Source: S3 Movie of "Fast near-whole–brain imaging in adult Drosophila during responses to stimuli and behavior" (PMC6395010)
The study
The authors use light field microscopy to record activity from nearly the whole brain of head-fixed adult fruit flies at high speed, while the flies behave or receive stimuli. The back of the head is opened, and the legs touch a ball so that the fly can typically rest, walk or groom.

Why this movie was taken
It records brain activity and spontaneous behavior together, with no stimulus given. Neurons throughout the brain express the calcium sensor GCaMP6f (pan-neuronal driver, probably nsyb-Gal4; brighter when calcium rises). Left: camera in front of the fly, infrared lit, with the ball below. Right, grayscale: maximum z projection of the reconstructed brain volume, after movement correction and subtraction of slow background and bleaching, so it mainly shows changes in fluorescence. The z-axis is 39 degrees from the anterior-posterior axis. The two views are simultaneous. No clock or scale bar is visible in the frames; the behavior camera ran at 100 Hz, but the movie's playback timing is not stated.

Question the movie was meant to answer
Does brain calcium activity vary with what the fly is doing, and if so, where?

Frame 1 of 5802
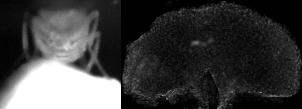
The fly's brain is a pair of optic lobes flanking a central brain, pierced by the oesophagus, whose passage probably makes the dark midline gap at the lower edge here. Sensory signals converge on central neuropils, such as the central complex, which helps set heading and action. Descending neurons then carry commands to leg motor circuits in the ventral nerve cord, outside this view, and ascending neurons report movement back. When neurons fire, calcium enters through voltage-gated channels and GCaMP6f brightens, lagging spikes and decaying over hundreds of milliseconds, so the signal is a smoothed readout of pooled activity. With no stimulus given, the experiment asks whether this activity follows the fly's own choice to rest, walk or groom, and whether any change is global or confined to particular regions.

At this moment the brain is mostly near its baseline: GCaMP6f is low across both hemispheres, apart from a small paired focus close to the midline, above the oesophageal opening. Its place suggests the central complex, though a projection cannot settle depth. The speckled rim is more likely noise or residual movement than firing. The fly has legs beside its head and reaching to the ball; one frame cannot show whether it is resting or stepping.

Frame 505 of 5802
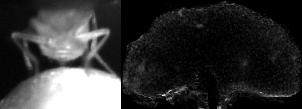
The fly alternates stepping with a pause and then stands still, and its brain follows. Two bouts of leg movement on a shifting ball each raise GCaMP6f around the oesophagus and in both optic lobes, with a clear fall between them. After the second bout the legs settle into one splayed posture and hold it while fluorescence drops across both hemispheres. The interior rises are hard to blame on residual brain motion, which should show mainly at edges. Probable drivers are leg feedback through ascending neurons, motor-related commands and state-setting modulators; their order cannot be read here.

The midline focus, better described as a short chain of spots than a pair, stays lit through both bouts, is brightest around the second, outlasts the oesophageal signal and is gone once the legs have settled. Central-complex neurons coupled to movement are one possibility. Rest is not total silence: two faint spots, one on each side of the oesophagus at nearly equal distances, dim and return while the legs stay planted, probably matching neurons in the two hemispheres, and a dorsal spot appears near the midline. Two bouts cannot establish causation.

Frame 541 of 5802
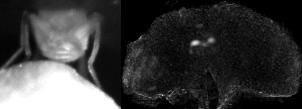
The fly breaks its rest to take up a new stance, and its brain responds in two overlapping phases. The legs pull in from the splayed posture to stand close beside the head, while the ball shifts under them. GCaMP6f rises modestly around the oesophagus and in the optic lobes, more clearly in one, as the legs begin to move, probably reflecting leg feedback and motor-related activity. By the end the peri-oesophageal signal has faded, while the lobe's weak, one-sided glow remains.

The midline chain comes slightly later: one spot is faint when the oesophageal signal peaks, then both sides brighten strongly while the legs and ball are still shifting, and they stay bright to the end. The delay could mean a slower build-up of calcium or a drive that arrives later in the movement; either way the chain still goes with movement here. The row of linked spots would suit the protocerebral bridge, where central-complex neurons carry heading and turning signals in other studies, though the projection cannot confirm it. The small dorsal midline spot was already lit at rest and does not grow, so it does not follow this movement.

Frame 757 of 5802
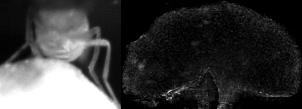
The fly now moves mainly one leg while the others hold their stance, and its brain shows no broad response. That leg, probably a foreleg, repeatedly lifts outward, sweeps across the front of the body, reaches the ball, which shifts under it, and swings out again to end planted. This could be reaching or isolated steps; the frames show no sustained rubbing to mark it as grooming. Local circuits in the ventral nerve cord can do much of such limb coordination, so the brain may contribute only sparse commands, too weak or brief for this projection.

The midline chain stays bright as the leg first lifts, then its calcium falls nearly to background and only faint spots return, although the leg keeps moving. Its neurons therefore do not simply track the motion of one leg. As the chain dims, the mirrored spots on either side of the oesophagus, seen earlier at rest, light up again at the same places; a dorsal midline spot flares later, and a spot appears late in one optic lobe. None of these can be tied to the leg from one event. The brightening oesophageal margin is probably residual tissue movement.

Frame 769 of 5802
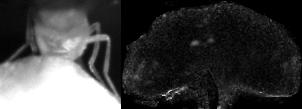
The fly finishes a postural adjustment, and a small set of its central neurons becomes active again. By these frames the outer legs keep a planted stance with only slight bending at the joints, but the ball still turns a little beneath them after a larger push around the start of the interval. In the midline chain, one spot grows from a faint trace to clearly bright and a second joins it, so calcium is rising in these neurons again.

The rise comes with or just after that push and is slow enough to be a lagging response to it, so it does not show that the chain acts without movement. It contrasts with the chain's silence while one leg moved alone, which suggests that a push shared by several legs, or the state behind it, engages these neurons better. If they are protocerebral bridge neurons, a heading or turning signal is another possibility; that remains a guess.

The earlier spot in one optic lobe gives way to a faint, diffuse glow, and the opposite lobe also brightens weakly. Movement-related modulation could contribute, but the change is near the noise, and no brain-wide response follows.

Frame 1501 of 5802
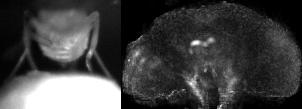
The fly alternates between rest and movement, and its brain twice switches from quiet to broadly active. While the stance holds, the midline chain is silent but a dorsal midline patch glows for about a hundred frames, into the next bout. Then the legs and ball move: GCaMP6f rises strongly on both sides of the oesophagus and in both optic lobes, with the chain close behind, in the largest response so far. When the legs stop, the oesophageal flanks fade first and the chain some tens of frames later. The mirrored spots beside the oesophagus then glow briefly, as in earlier rests.

The second bout builds in steps. Small leg movements bring up the chain and foci in one optic lobe while the flanks stay quiet; only when the legs and ball move strongly do the flanks follow, still rising at the end. So the order is not fixed, and the chain needs less movement than the flanks.

The oesophageal flanks carry ascending and descending traffic, so leg feedback and motor commands are likely contributors, though tissue motion may add edge signal. Visual feedback is a lesser one: flies with painted-over eyes keep the global walking response (PMC10168698). The chain's similar pattern each time gives no sign of a shifting heading signal.

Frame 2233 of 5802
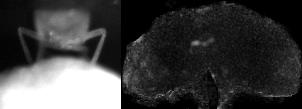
The fly keeps stepping, then rests, and its brain stays broadly active before falling silent and re-engaging region by region. While the legs move, the oesophageal flanks, optic lobes and midline chain remain bright. When movement stops, the flanks collapse first and the chain some fifty frames later, with a weak flicker as one leg shifts, then vanishes while the ball is still. Its outlasting the broad response suggests longer firing, or slower calcium clearance, in these neurons.

The chain then returns faintly before any visible leg movement, so it can precede as well as follow action, perhaps as arousal or preparation. As the legs shift slightly, it brightens further with three foci in one optic lobe and then a dorsal midline patch, but the flanks stay quiet. Those foci probably belong to a few visual neurons; they fade and recur at the same places, and are still lit when stronger leg and ball movement brings in the flanks and both optic lobes. The chain keeps its shape throughout, which fits shared gain or arousal better than a moving heading signal.

Finally the legs splay and a blurred bar crosses beneath the body, perhaps forelegs grooming, yet the broad activity is gone and the chain is fading. If so, the kind of movement matters, not movement alone.

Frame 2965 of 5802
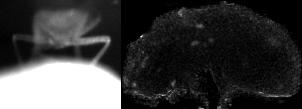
The fly takes one last step and then stands and grooms, and its brain responds locally instead of globally. Early on the legs and ball shift and the midline chain brightens again, with only a slight haze on the oesophageal flanks. Several legs then keep one braced stance on an almost still ball, while blurred appendages flick beside the head. The rounded, striped mass that hung steadily beneath the fixed upper body during standing and stepping now leaves view and swings back repeatedly. Its mobility marks it as the abdomen, not the face, probably moved as the hind legs rub it; that makes hind-leg grooming likelier for this stretch than foreleg grooming.

GCaMP6f rises in many discrete foci in one optic lobe and a few in the other, then fades unevenly, while the flanks stay quiet. These foci probably mark groups of visual neurons driven by state or self-generated visual motion, though one episode cannot show the cause. The dorsal midline flares several times, with little relation to where the abdomen is.

Once grooming is under way the chain stays weak. This supports the idea that the type of movement matters: in other flies walking raises activity across the brain, while grooming correlates only with ventral regions (PMC10168698).

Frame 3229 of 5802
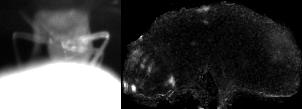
The fly stays braced and probably continues hind-leg grooming, while its brain again answers with local activity. For about a hundred frames the abdomen is out of view and the brain is nearly silent, with only weak flickers in the midline chain. The abdomen then swings forward again and stays in view, at times reaching down toward the ball, as thin appendages flick beside the head.

A dorsal midline patch brightens after the abdomen returns and fluctuates while it stays; its place at the tissue edge means body-driven brain movement could contribute. The chain's flickers occur with the abdomen both in and out of view, so posture does not drive them. Later, one optic lobe lights up in sharp foci, joined by a spot between that lobe and the oesophagus, while the other lobe gains only a diffuse glow.

Some foci lie where weaker ones appeared before, so the same neurons are probably recruited again. Because they lag the abdominal bend, posture alone does not explain them; one-sided visual input from moving appendages or spontaneous activity could. The oesophageal flanks remain quiet, unlike in the earlier leg-repositioning bouts.

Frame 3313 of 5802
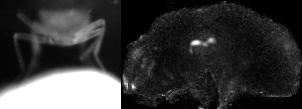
The fly breaks its braced stance, and its brain shifts from optic-lobe activity to the midline chain. The legs step to new positions and the ball shifts under them. GCaMP6f in the chain rises from a trace to steady brightness and stays high after the abdomen (if that is the mass) withdraws from view. Calcium decay could not sustain this, so these neurons probably keep firing. One side is brighter and extends a curved arm downward, a shape that suits the handlebar-like protocerebral bridge. Because the pattern grows largely in place, it again suggests changing gain or arousal more than a travelling heading signal.

The optic-lobe foci outlast the first leg movements and then dim, while the spot beside the oesophagus fades sooner, so these groups are not driven as one. The oesophageal flanks gain at most a faint haze, so leg repositioning does not always engage the brain broadly. The dorsal patch fades while the abdomen is still bent, which weakens my suggestion that abdominal posture produced it.

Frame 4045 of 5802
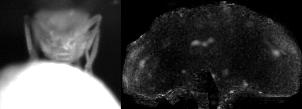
The fly goes from probable grooming to vigorous stepping, and its brain switches from near silence to broad activity. While most legs stay braced, the abdomen is first out of view, then bends to one side, then returns to the midline; GCaMP6f in the midline chain falls to background, leaving foci in the optic lobes and later a dorsal midline patch.

The chain re-engages first: it brightens while the legs lift beside the body but the ball hardly moves and the oesophageal flanks are quiet. When the legs then step and the ball turns strongly, the flanks and both optic lobes brighten within a few tens of frames, and flank activity pulses as stepping goes on, as leg feedback, motor commands and arousal would predict. The early chain signal could reflect arousal or preparation, or simply the smaller leg movements.

During a pause the flanks drop while the chain dims only partly, and compact foci appear in both optic lobes with small spots on either side of the oesophagus. Renewed stepping raises the flanks and lobes again, more weakly, before everything declines as the legs settle, the chain last. The roughly paired foci suggest matching neurons in the two hemispheres, perhaps sharing a state signal.

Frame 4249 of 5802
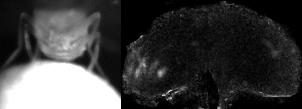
The fly rests, and its brain quiets everywhere except the optic lobes, where one side becomes more active. While the legs hold one stance on a still ball, GCaMP6f in the midline chain and the spots flanking the oesophagus decays to background, as expected if the drive from the last movement has ended. One optic lobe instead keeps its foci and gains elongated, roughly parallel streaks closer to the central brain, while the other dims to a faint streak. The streaks probably follow layers or bundled processes of visual neuropils, and their inward addition could mean deeper visual stages are being recruited.

Because this happens without visible leg or ball movement, my earlier explanation by self-generated visual motion cannot cover all optic-lobe activity; spontaneous firing is now likelier here. The innermost focus appears before the legs splay at the end, and is brightest then. The chain shows only a trace and the flanks stay quiet, though indicator lag could hide a response just beginning.

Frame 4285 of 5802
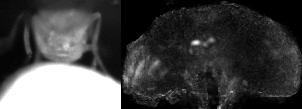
The fly goes from rest into stepping, and its brain re-engages broadly within a few tens of frames. As the legs shift and surface marks on the ball pass beneath them, GCaMP6f climbs in the midline chain and on the oesophageal flanks together, each about halfway to its final level at the same time; the chain only looks earlier because its signal is stronger and more compact. The flanks keep brightening as stepping continues and one leg swings outward, and both optic lobes gain a diffuse glow.

The parallel rise fits leg feedback, motor traffic and a general arousal signal arriving together; indicator lag and unequal signal strength prevent a finer order. The faint chain trace just before the step could still be an early sign of it. The chain again grows in place, stronger on one side.

In the already active optic lobe, the innermost focus fades as nearby streaks broaden, so walking reshapes its spontaneous pattern instead of simply amplifying it. Ball-driven or self-generated visual motion may contribute, as may arousal.

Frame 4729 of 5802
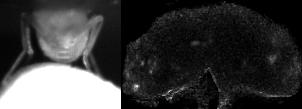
The fly stops stepping and stands, and its resting brain produces bursts of two kinds. As the legs plant, GCaMP6f in the oesophageal flanks falls first while the midline chain stays bright. The chain then drops to a faint, one-sided trace, again outlasting the broad response, and the mirrored spots beside the oesophagus glow as in earlier rests.

Then, with legs and ball still, both oesophageal flanks brighten in a narrow V for several tens of frames, and do so again about 170 frames later, the second time with an elongated streak between the central brain and one optic lobe and a dorsal midline patch. The chain and most of the optic lobes do not join, and the pattern is sharper and more ventral than in stepping, so a different set of neurons is probably active, perhaps in the gnathal region, which houses feeding circuits in other work. Swallowing or other tissue movement could add to the edges.

Between these bursts, strong, compact foci light up on both sides of the brain for roughly a hundred frames, the innermost pair almost equally far from the midline. They begin before one leg shifts slightly, so that adjustment does not start them; a shared input or cross-midline connections could. One lobe's focus flares again later. Rest therefore includes coordinated activity.

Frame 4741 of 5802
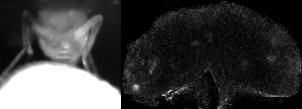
The fly breaks its stand and starts to move, but its brain has not yet responded broadly. One leg's lower segments swing outward over the ball, while pale limb segments, probably forelegs, come into view in front of the body on both sides. This could be the start of a step or of foreleg grooming; no rubbing is visible yet to tell them apart.

GCaMP6f in the oesophageal flanks stays near background, and the midline chain keeps only its faint one-sided spot, with at most a trace beside it. Over so short an interval, calcium may not have had time to build up, so this quiet does not show that the movement leaves the brain unengaged. The optic-lobe foci mostly persist at low level, one group now appearing as a short streak, so resting activity there carries over into movement onset. Bright flecks along the ventral margin are probably tissue motion.

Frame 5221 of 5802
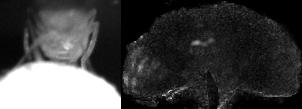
The fly soon settles back into a stance, but its brain keeps several local activities going. As the outstretched leg draws in, GCaMP6f in the midline chain climbs from a trace to linked foci. A dorsal midline patch and a strong elongated streak between the central brain and the opposite optic lobe then light up while the legs are still, and as the streak fades both oesophageal flanks brighten moderately and decay. This repeats the earlier resting burst of flanks and streak, so the two probably belong to one circuit event that needs no leg movement.

The chain dims and recovers more than once. The recoveries come with small leg adjustments on one side, while the ball stays nearly still and the flanks stay low, so these neurons respond to lesser movements, or to the arousal behind them, than the flanks do. The optic lobe's foci come as separate flashes during the stand, one group with a small leg adjustment and another before the legs visibly reposition, so both movement-linked and spontaneous drive are possible.

At the end, the legs rearrange and a blurred limb crosses the front of the body, as in a step or the start of grooming. The chain and lobe are then bright, but the flanks stay near background, so no brain-wide response has developed yet.

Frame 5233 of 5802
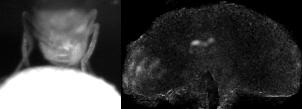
The fly completes a quick leg adjustment, and its brain answers mainly by reshaping activity that was already there. The limb crossing in front of the body swings away and the legs on that side gather into a narrow stance, while the opposite legs change little. With no repeated rubbing, this fits a single step better than the grooming I left open.

GCaMP6f in the midline chain stays bright, its two end spots now standing out more clearly than the link between them, so these neurons probably keep firing through the step. In the active optic lobe, the outermost foci weaken while a diffuse patch grows nearer the central brain. Visual feedback from the moving limb could shift activity between neuropil layers, but ongoing spontaneous firing could too.

The oesophageal flanks gain at most a faint haze, so one step may be too brief to drive them, or their calcium may still be building. The sharp ventral-edge flash fades as the legs settle, supporting tissue motion as its cause.

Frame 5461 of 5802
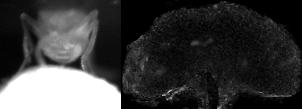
The fly stands almost still, yet its brain produces a strong local burst beside the oesophagus, as it did in earlier stands. The outer legs hold their stance and the ball is still while GCaMP6f rises steeply on both ventral flanks of the opening, then decays through a dimmer stage to near background. A streak lateral to the oesophagus appears before the burst and again at its height, as in the previous bursts, and a dorsal midline spot glows as it builds. This repeated grouping suggests one circuit event, probably in the gnathal region, which houses proboscis motor neurons and taste circuits in other work; oesophageal or muscle movement could add to it. So flank activity need not report leg movement.

A small, dim tip shows beneath the body around the burst. It sits at the end of the striped mass, so it is probably the tip of the abdomen, and it was also visible in an earlier long stand while the flanks were quiet. It is therefore no evidence for proboscis extension, which this view does not show.

The midline chain was fading before the burst and does not rise with it, so the two are not driven together. It recovers slightly as another leg comes down beside the body, while the optic lobe keeps only weak, shifting foci.

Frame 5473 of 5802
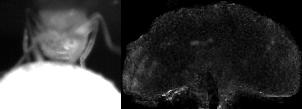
The fly leaves its stand for a brief repositioning, and its brain has not engaged broadly. The legs on one side rearrange, with limb segments crossing beside the head. On the other side a leg reaches outward with its lower segments clear of the ball, while the ball turns only slightly. Legs moving on both sides could open a walking bout, but so little ball rotation fits a step or a change of stance equally well.

GCaMP6f in the midline chain stays weak, with its two end spots joined by a faint link, so these neurons gain no clear drive yet, although calcium may have had too little time to build up. The oesophageal flanks show at most a slight haze. In the more active optic lobe, discrete foci give way to a dim, diffuse glow, perhaps continuing spontaneous activity or the start of movement-related modulation; the change is close to noise.

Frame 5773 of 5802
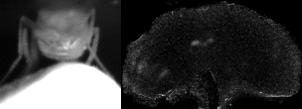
The fly soon ends its brief step and stands, and its brain passes through a series of local activities without a visible broad response. As the outstretched leg plants, GCaMP6f in the midline chain rises, with the curved arm showing again on its brighter side, and a row of foci lights up in one optic lobe. The chain's drive was therefore only delayed in the calcium signal at movement onset.

The foci last into the stance, then fade as the legs draw in and the ball turns. A dorsal midline patch with nearby spots brightens before that turn, partly outlasts it, fades, and weakly returns during the stand, so it follows neither leg nor ball motion closely. The chain dims but persists, which probably needs continued firing.

Finally, small leg adjustments and another ball turn accompany a modest brightening of the chain and a new optic-lobe focus nearer the central brain. The oesophageal flanks stay quiet, so minor movements again seem not to recruit them.

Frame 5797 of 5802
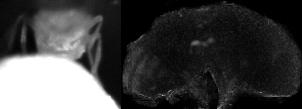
The fly moves from small leg adjustments into stepping, and its brain begins to shift from discrete spots to a more diffuse response. Legs on both sides take new positions throughout, and a darker patch on the ball passes out of view, so the ball is turning as in walking.

GCaMP6f in the active optic lobe first spreads into several foci, which then dissolve into a broad, faintly streaked glow, as at an earlier stepping onset. Walking-related arousal or self-generated visual motion could recruit more neurons there while the resting pattern fades. The midline chain stays lit and ends with its linked spots and downward arm clearer, so its neurons probably keep firing.

By the end, a weak haze appears on both oesophageal flanks, consistent with leg feedback and motor traffic building up in slow calcium, though it is close to noise. The leg adjustments I called minor were therefore probably the start of this bout, and the movie ends before a full broad response could show.

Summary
Pan-neuronal GCaMP6f turns firing across the fly's brain into a slow calcium signal while ventral nerve cord circuits move the legs, exchanging commands and feedback with the brain through descending and ascending neurons. Times are frame numbers, because playback rate is unknown. The fly made two stepping bouts, each with a broad calcium rise, then stood still as the brain quieted (1–505). The largest responses, in the oesophageal flanks, optic lobes and midline chain, came with leg-and-ball movement near 1040–1160, from 1470 to about 1590, near 2090–2130 and at 3680–3990; stepping at 4285 gave a weaker one. Probable grooming, mostly with the hind legs (about 2190–3640, broken by a step near 3260), came instead with local optic-lobe foci and quiet flanks. Rest was not silent: a mirrored pair of spots beside the oesophagus recurred, mirrored foci flashed in both optic lobes (about 4500), and the flanks burst repeatedly while the legs were still (about 4430, 4600, 4840 and 5360). The chain often outlasted broad responses and sometimes brightened before them. The movie ended in stepping with only a weak haze on the flanks.

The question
Yes, activity varies with behavior, but the movie answers "where" only partly. Stepping usually engaged the oesophageal flanks, optic lobes and midline chain together, and these regions mostly quieted at rest. Probable grooming engaged mainly local optic-lobe foci and a dorsal midline patch, so the type of movement matters; in other flies walking raises activity in all brain regions, while grooming correlates only with ventral ones (PMC10168698). The match is loose: small leg movements often raised the chain without the flanks, stepping before 3313 left the flanks near background, and resting brains showed bursts. Vision is probably not the main cause: blind norpA flies in the study's S4 movie also show broad activity with movement, and painting over the eyes leaves the global walking response (PMC10168698). One fly, depth-collapsed projection, indicator lag and possible tissue motion prevent firm anatomy, order or causation.

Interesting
1. The midline chain keeps its shape, is brighter on one side, and outlasts the flanks by some tens of frames. It can also rise first, before visible leg movement (about 1950) or before the ball turns (about 3620). It could be the protocerebral bridge under changing gain or arousal; in other flies bridge components were active from walk onset but not before (PMC10168698). I am fairly sure of the persistence, less of the identity. Test: image bridge-specific driver lines with ball tracking, and compare decay with a voltage indicator.

2. Mirrored activity appears at rest: the pair of spots beside the oesophagus returns at the same places (331, 431, 1251, 4401, and 631 while one leg moved), and optic-lobe foci flash on both sides near 4500. Matching neurons may share spontaneous or state-related drive. I am fairly sure of the foci and the pair, unsure of the coordination. Test: record in darkness, measure cross-hemisphere correlations, then silence candidate commissural neurons.

3. The oesophageal flanks burst at rest with a sharper pattern than in stepping, often with an elongated lateral streak and without a rise in the chain. This could be gnathal feeding-related activity, or swallowing that moves the tissue; the tip seen below the body near 5360 is probably the abdomen's and does not settle it. I am fairly sure the bursts recur, unsure of the cause. Test: film the proboscis from the side, image a calcium-insensitive fluorophore alongside GCaMP, and silence proboscis motor neurons.

